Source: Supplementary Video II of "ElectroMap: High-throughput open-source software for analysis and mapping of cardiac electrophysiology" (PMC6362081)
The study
The authors present software that processes optical and electrode recordings of the heart, and test it on simulated data, mouse atria, guinea pig hearts and human recordings.

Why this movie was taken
It demonstrates the beat-to-beat analysis of a long recording. An isolated guinea pig heart was loaded with the voltage dye Di-8-ANEPPS, paced with electrodes in a 5-8-5 Hz protocol over 70 s, and imaged at 500 Hz (64 × 64 pixels, 320 µm per pixel). The movie is not raw fluorescence: it shows a computed map of APD50 (action potential duration, from upstroke to 50% repolarisation) for the imaged heart, one map per beat. Colour scale 40 ms (blue, short) to 120 ms (red, long). Printed labels give the beat number (46 to 56) and the pacing; the rate is switched from 5 to 8 Hz after beat 48. The heading and some labels carry the authors' own interpretation. No clock or scale bar; the movie has more distinct frames than beats, and why is not stated.

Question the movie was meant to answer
How does action potential duration, and its pattern across the heart, behave from beat to beat around the change in pacing rate?

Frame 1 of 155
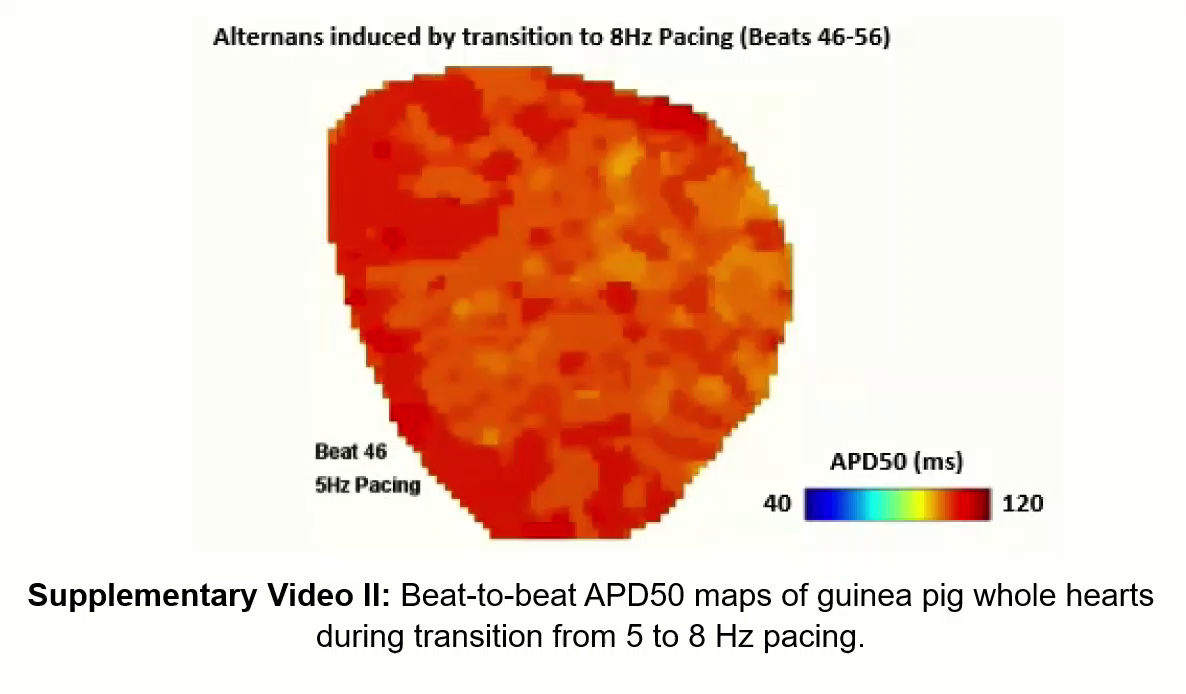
The ventricular muscle of this isolated guinea pig heart is firing long action potentials during steady 5 Hz pacing. Each 320 µm pixel pools the dye signal of many myocytes, coupled electrically through gap junctions. In guinea pig ventricle, sodium current drives the upstroke, L-type calcium current sustains a plateau and triggers calcium release from the sarcoplasmic reticulum, and delayed-rectifier potassium currents (IKr, IKs) and then IK1 repolarise the cell. APD50 therefore mostly reports the balance between calcium entry and potassium exit during the plateau.

At beat 46 almost the whole surface lies at roughly 95–110 ms. One flank and the narrowing end, presumably the apex, repolarise slightly later than the centre and opposite flank. That gradient could reflect regional differences in channel expression, but the fine patchiness may be largely measurement noise, given 2 ms sampling.

At 5 Hz the cycle lasts 200 ms, so about 100 ms remain after half-repolarisation for channels to recover and calcium to be cleared. Pacing at 8 Hz will cut the cycle to 125 ms, testing whether the myocytes can shorten and recover uniformly, or start alternating long and short beats. The heading announces alternans, but a single map cannot show it; this beat is the long, fairly uniform baseline.

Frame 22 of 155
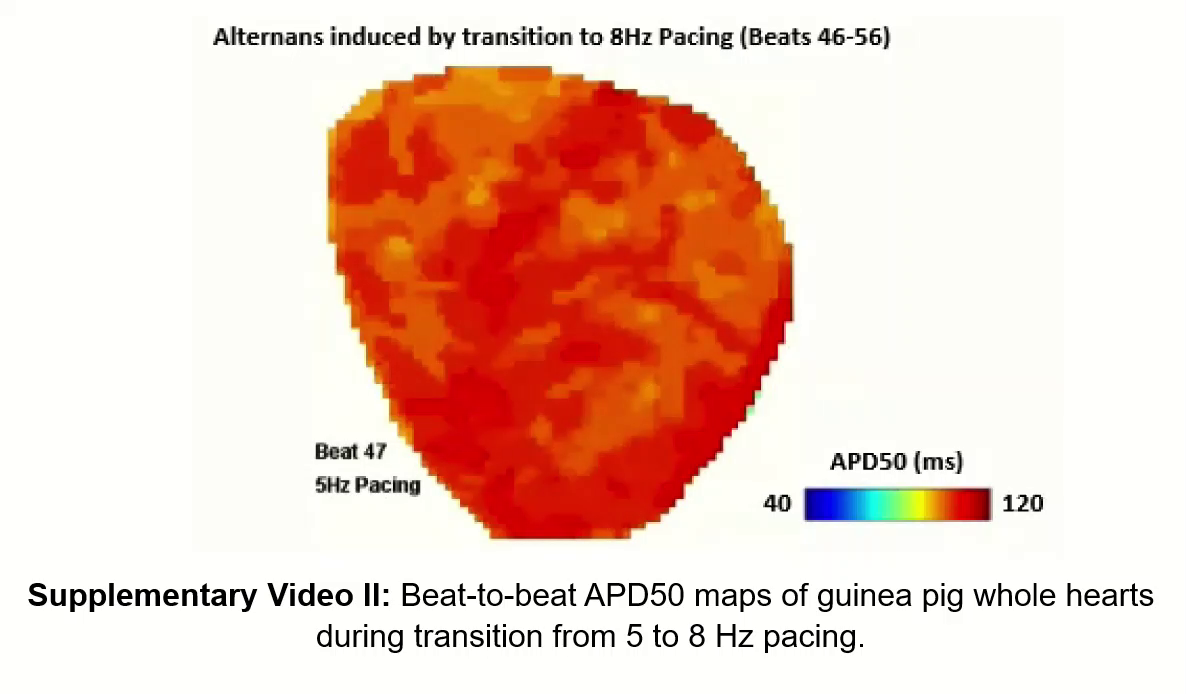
The ventricle keeps its long action potentials on the next 5 Hz beat, so 200 ms still gives the myocytes enough time to recover without shortening. At beat 47 nearly all the surface again lies at about 96–110 ms (median about 103), but the pattern has shifted: the centre and the lower part of the opposite flank now repolarise later, while the broad end and parts of the previously long flank repolarise earlier. The narrow end stays long.

Channel expression cannot change within one beat, so this shift must come from something faster: noise or residual motion in the optical signal, or small beat-to-beat variation in calcium release and plateau currents. It does not overturn a fixed regional gradient. In the authors' longer movie of this protocol, earlier 5 Hz beats share beat 46's late flank and narrow end, so beat 47 is the unusual one. Gap-junction coupling should smooth voltage differences between adjacent 320 µm patches, so the finest mottling is probably measurement error.

Weak alternans at 5 Hz would make alternate beats differ consistently; averaged over those earlier beats, odd and even maps differ by only about 0.2 ms.

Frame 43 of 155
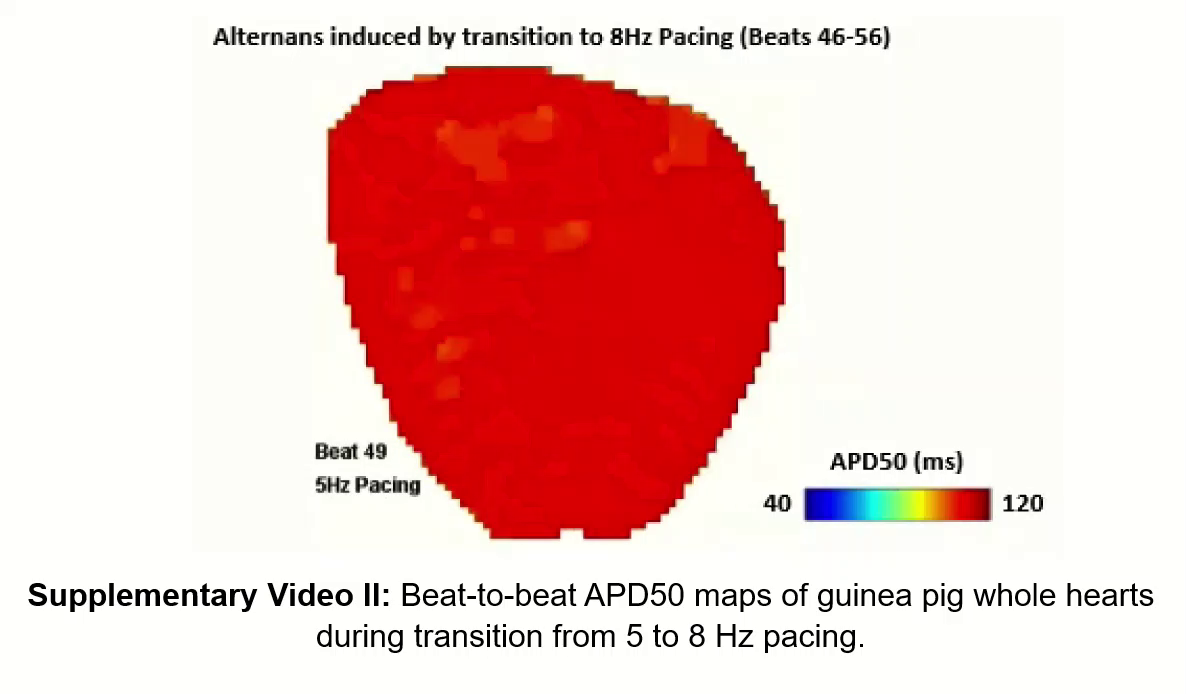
The ventricle shortens slightly, then lengthens across almost its whole surface. At beat 48 the first flank again repolarises late, while the centre and opposite flank lie near 100 ms, so the beat 46 gradient has returned. That supports a modest, fixed regional difference of a few milliseconds, disturbed on beat 47. The opposite flank has gone short-long-short-long, but earlier 5 Hz beats in the authors' longer movie show no consistent alternation, so beat-to-beat noise is the simpler reading.

At beat 49 nearly all the muscle lengthens, from a median of about 101 to 108 ms. If 8 Hz had already shortened the preceding interval, restitution (less rest, shorter action potential) would predict shortening, so the lengthening fits the printed 5 Hz label better than a switch straight after beat 48. Extra rest does not explain it either: beat 48 was only about 2 ms shorter than beat 47, so beat 49 gained only about 2 ms of recovery. Such sudden uniformity is suspicious, because gap junctions smooth voltage only locally; the next upstroke or the analysis window may have distorted this beat's measurement. If the lengthening is real, an impulse arriving 125 ms after this upstroke would find incompletely recovered calcium and potassium channels.

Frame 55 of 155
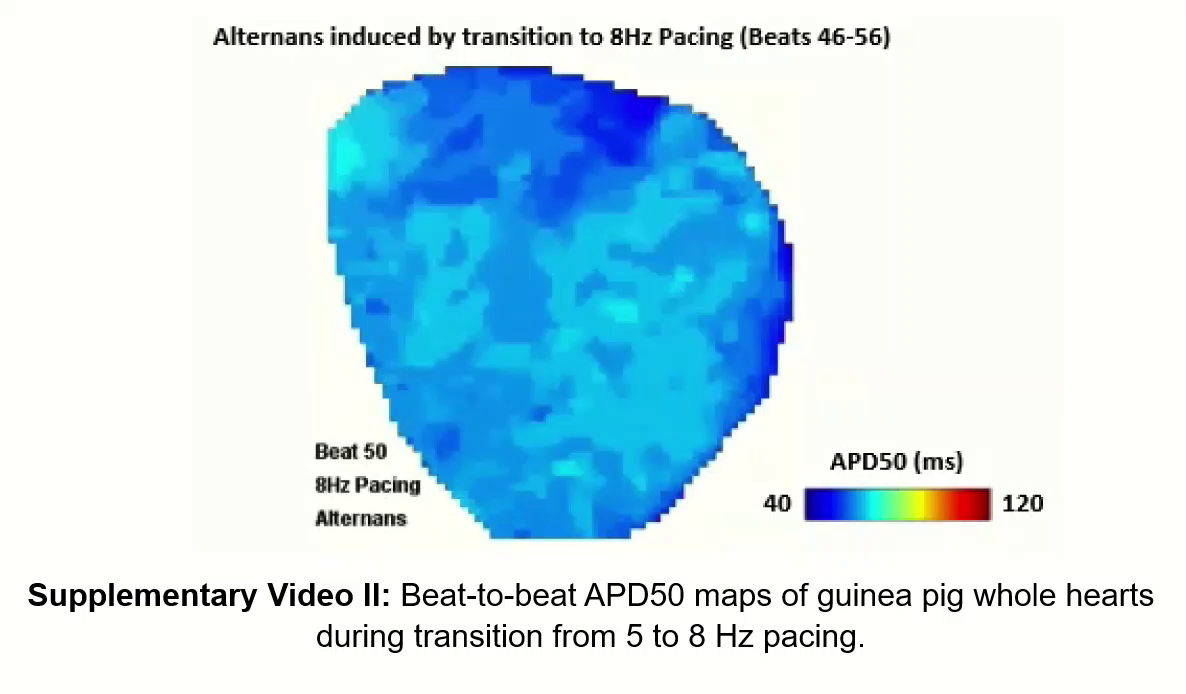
The ventricular muscle cuts its action potential almost in half in one beat: APD50 falls from about 108 ms at beat 49 to mostly 55–65 ms (median about 61) at beat 50, the first labelled 8 Hz. This supports beat 50 as the first early beat. If its upstroke came 125 ms after the last, only about 17 ms separated it from half-repolarisation.

L-type calcium channels were probably still partly inactivated and residual IKs was still open, so the plateau would be weak. Incomplete repolarisation could also shrink the optical upstroke and shift the 50% level, exaggerating the shortening.

The drop is tissue-wide but uneven: much of the broad end and the very rim of one outer flank are shortest, near 50 ms in places, while the muscle just inside that rim is close to the average and one basal corner approaches 70 ms. Slightly shorter action potentials at parts of the broad end on beat 49 should have allowed more recovery, so restitution alone does not explain this pattern. “Alternans” is the authors' label; it needs a long beat 51.

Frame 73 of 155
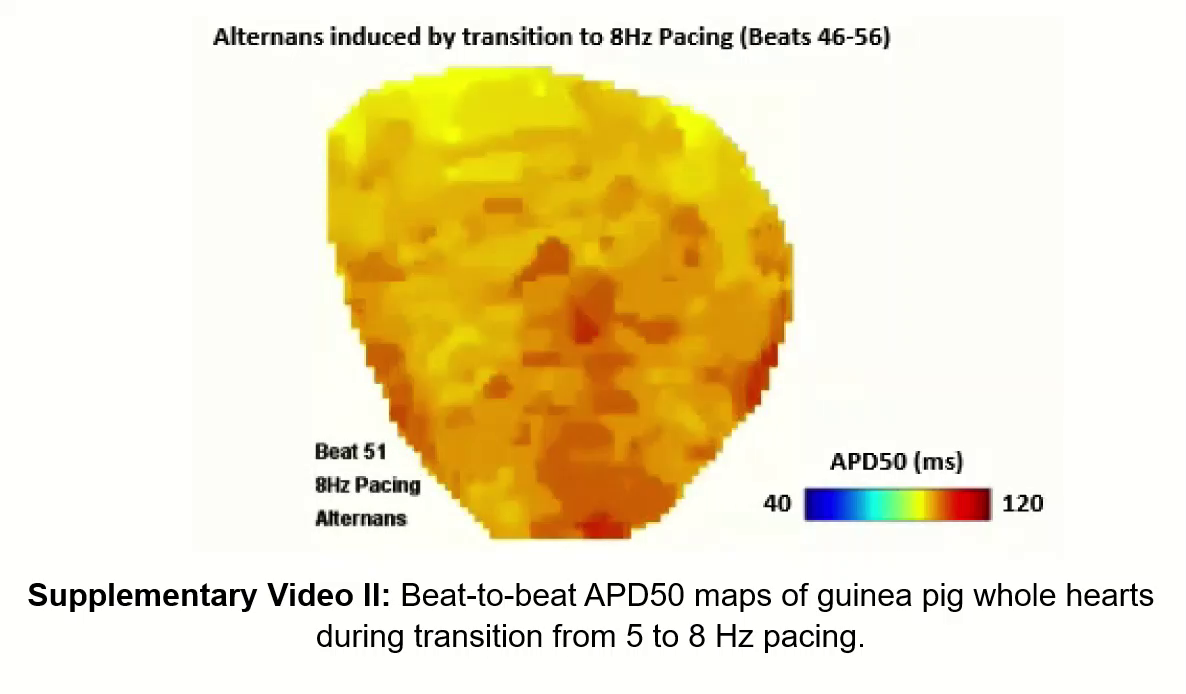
The ventricle rebounds to long action potentials on the second 8 Hz beat, recovering most of the duration it lost: APD50 climbs from a median of about 61 ms to about 96 ms (most of the surface 88–101). Restitution explains the rebound well. Because beat 50 ended early, a 125 ms cycle would leave about 64 ms after half-repolarisation instead of 17, allowing more L-type channels to recover and more delayed-rectifier current to switch off. Calcium release, which also needs recovery time, probably differs between these beats, but a voltage dye cannot show it.

All the imaged muscle lengthens together, so this swing is spatially in phase (concordant). The rim of the lower outer flank goes from among the shortest to among the longest, as restitution predicts, although edge signals are the weakest. The broad end does not: it is relatively short on both beats, while the narrow end is again long, suggesting intrinsic regional differences.

Beat 51 passes the test for alternans, but one long-short-long sequence could be a transient. With only about 29 ms of recovery, beat 52 should be short again.

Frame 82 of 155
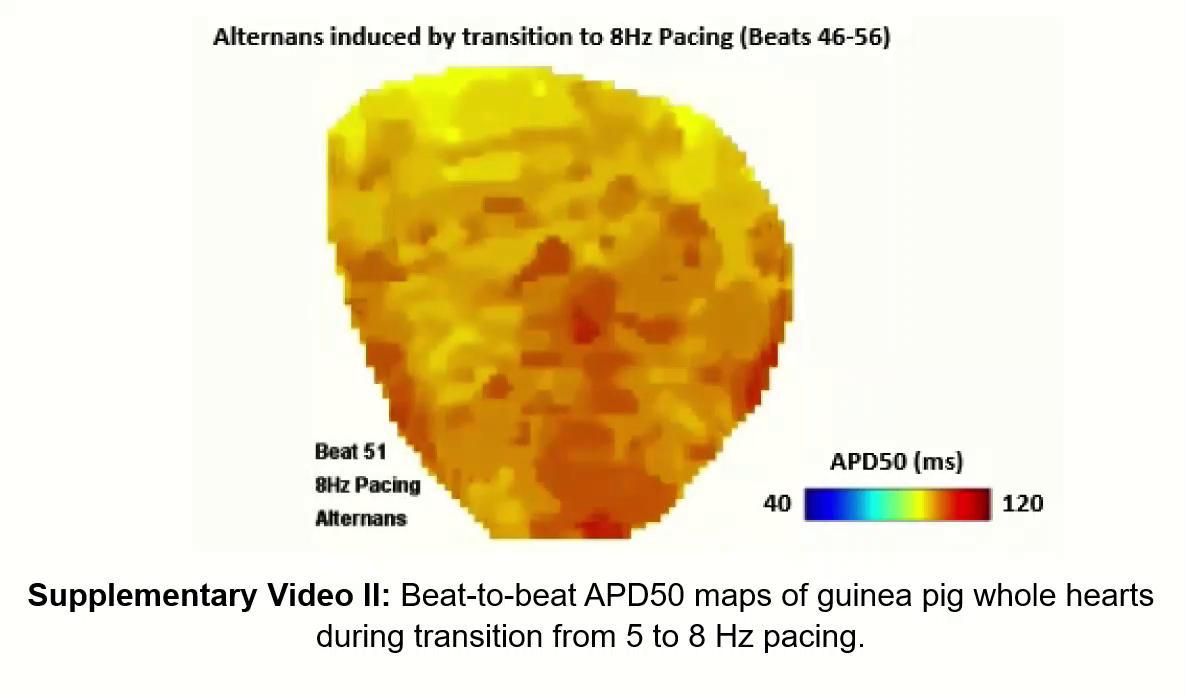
The ventricle has not fired another beat in this interval: the map still belongs to beat 51, with the same late-repolarising narrow end and midline patches and the same earlier-repolarising broad end. The slight deepening of tone comes from video compression of a held map, so it is not a gradual lengthening of the action potential.

Each map condenses one whole beat into a single duration per pixel, so the repeated pattern adds no independent evidence that the patches are real, nor does it show repolarisation spreading through the muscle. The alternans question therefore stands where it was. The myocytes have shown one short beat and one recovery, and only beat 52 can show whether the long beat 51 leaves them too little time to recover their calcium and potassium channels, or whether they are already settling to 8 Hz.

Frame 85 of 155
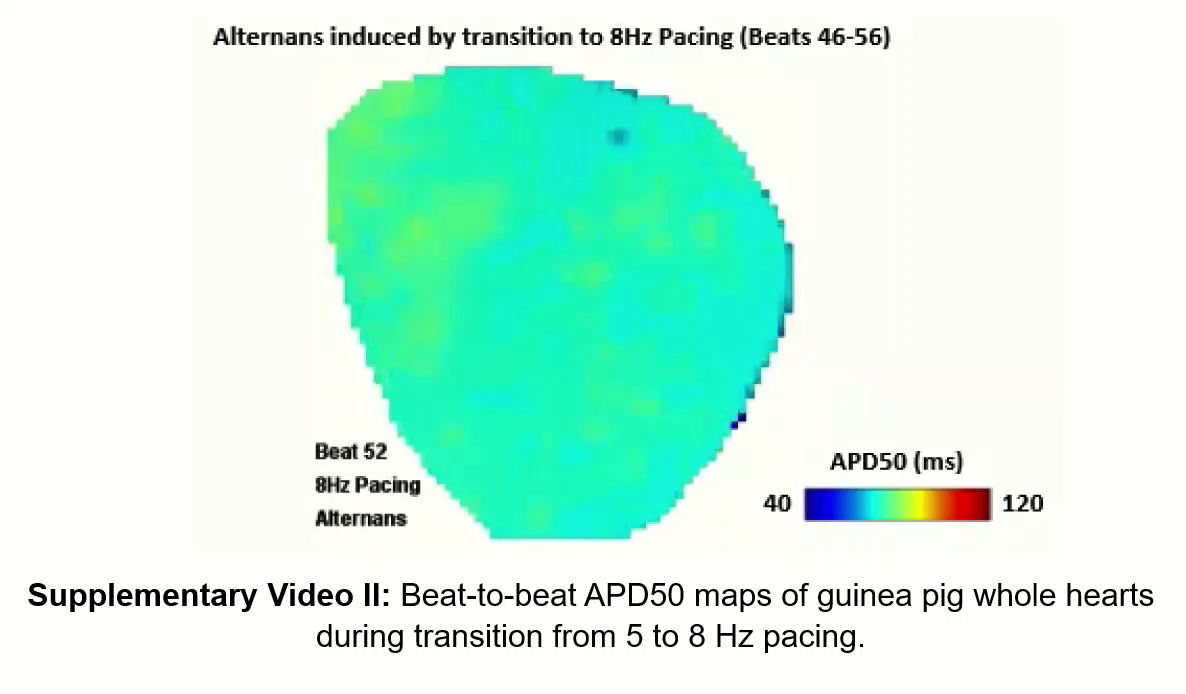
The ventricle shortens its action potential again on beat 52, so durations now run long-short-long-short, in step across the surface. This is much stronger evidence for concordant alternans, though the swing is shrinking: the median APD50 falls from about 96 to about 72 ms (most of the surface 68–77), not as far as at beat 50. The successive changes have been about 46, 34 and 24 ms. Restitution predicts this, since beat 51 left roughly 29 ms of recovery rather than 17, probably letting more L-type channels reopen. Calcium-release alternation could also contribute.

The outer flank goes from late to among the earliest, while one basal corner and its flank stay longest. The narrow end loses its delay, weakening my view that it is intrinsically slow. The mottling also softens, possibly because a steeper repolarisation makes the 50% crossing less noise-sensitive. The few very short rim pixels are probably weak-signal errors.

About 53 ms now remain for recovery, so beat 53 should lengthen, perhaps less than beat 51 if the myocytes are settling.

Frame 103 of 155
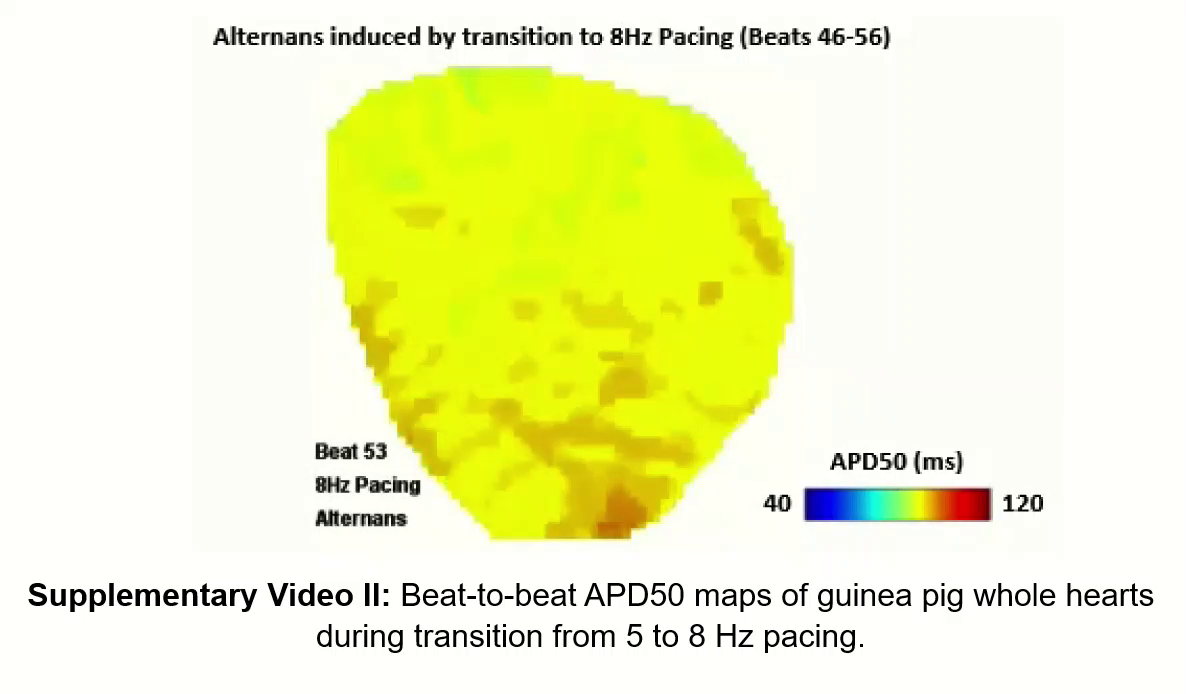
The ventricle lengthens again on beat 53, as restitution predicted, but less than before: the median APD50 rises from about 72 to about 89–90 ms, reaching the mid-90s in parts of the narrow end. The successive changes (roughly 46, 34, 24 and 17 ms) keep shrinking, each about three-quarters of the one before, so this looks like damped, concordant alternans, with the myocytes settling toward the faster rate.

Assuming 125 ms cycles, rests of about 17, 29, 53 and 64 ms gave about 61, 72, 90 and 96 ms. The curve flattens with longer rest, probably as L-type channels near full recovery and residual IKs decays. Below a slope of one, each beat overcorrects less. Gradual calcium adaptation could also contribute.

The basal corner that was longest on beat 52 loses its lead, also fitting restitution. The narrow end's delay returns, so it seems tied to long beats rather than fixed. Beat 54 follows about 35 ms of rest, so it should shorten to about 77 ms.

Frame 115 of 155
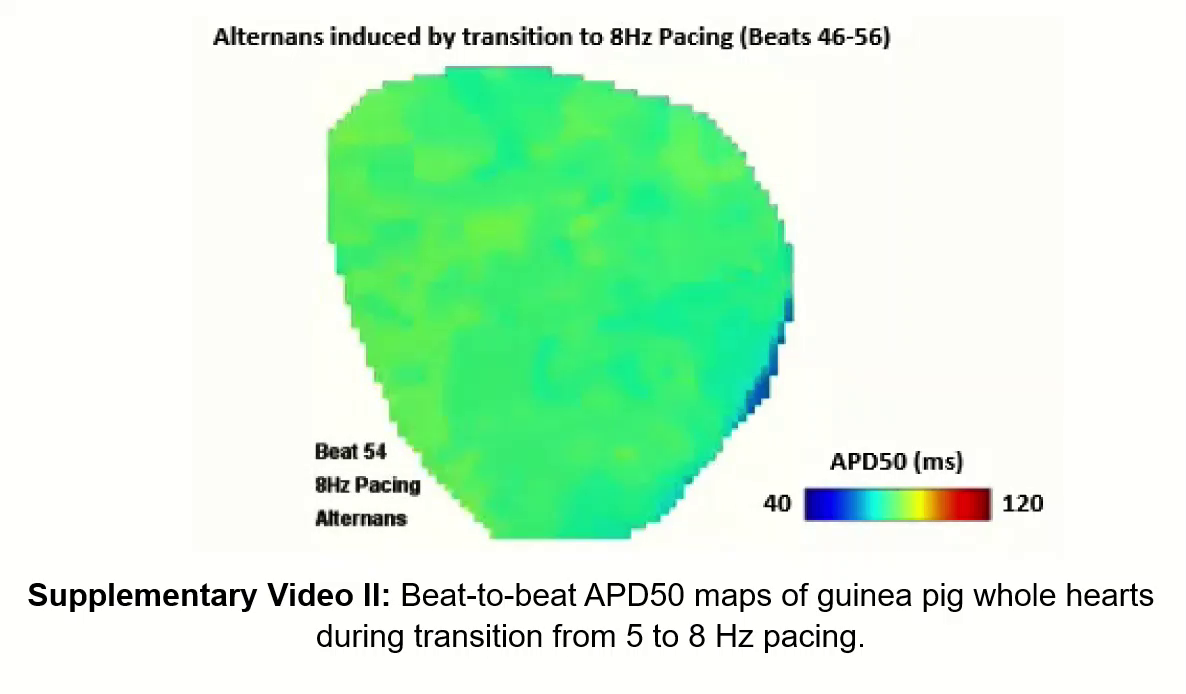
The ventricle shortens a third time at 8 Hz, so the alternation persists, still in step across the surface. The median APD50 falls from about 89–90 ms to about 77 ms (most of the surface 72–80) at beat 54, where restitution placed it, and clearly longer than the short beat 52. The swing is about 13 ms, down from 17, so the damping continues at nearly the same pace.

Beat 53 left about 35 ms of rest, more than the 29 ms before beat 52, and duration rose accordingly by about 4 ms. Nothing beyond the existing restitution curve is needed to account for this beat. That does not exclude calcium: if calcium release also recovers with rest, its contribution is already folded into the curve, and a voltage dye cannot separate it from recovery of L-type and delayed-rectifier currents.

The narrow end again loses its delay and the outer flank again repolarises earliest, a repeatable short-beat pattern. The flank's very short rim is probably edge-signal error. About 48 ms now remain for recovery, so restitution predicts about 86 ms for beat 55.

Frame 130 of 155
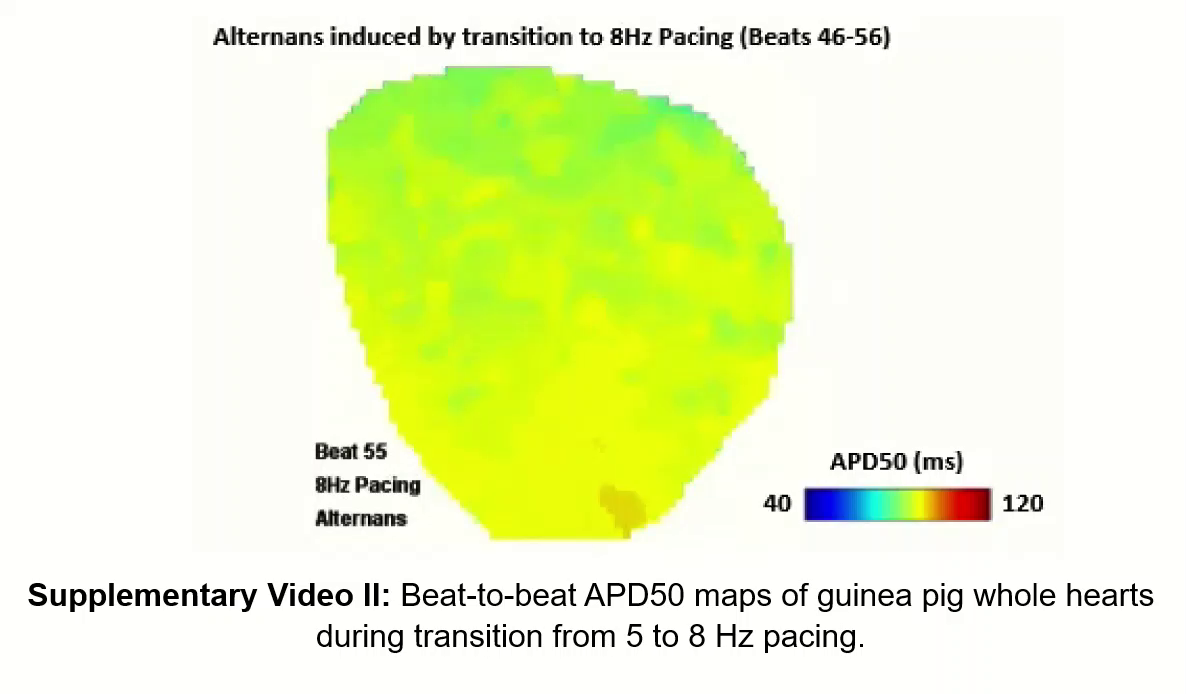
The ventricle lengthens again, in step, for a third short-long pair at 8 Hz: the median APD50 rises from about 77 to about 86–87 ms at beat 55 (most of the surface 81–89). That is what restitution predicts after roughly 48 ms of rest. It is a little shorter than beat 53, which had about 53 ms, so extra shortening by lingering IKs is not needed, though a millisecond or two of it could hide in map error.

The swing is now about 10 ms. Long beats have fallen (about 96, 90, 86 ms) while short beats have risen (about 61, 72, 77), so both are converging toward a duration in the low 80s.

The alternans is in phase but uneven: the outer flank and narrow end swing by about 13 ms and the broad end by only about 7, probably through regional differences in recovery or calcium handling. The flank's very short rim, seen again on beat 54, vanishes on this long beat, so it may be partly real or a beat-dependent edge error. If damping continues, beat 56 should shorten only to about 79 ms.

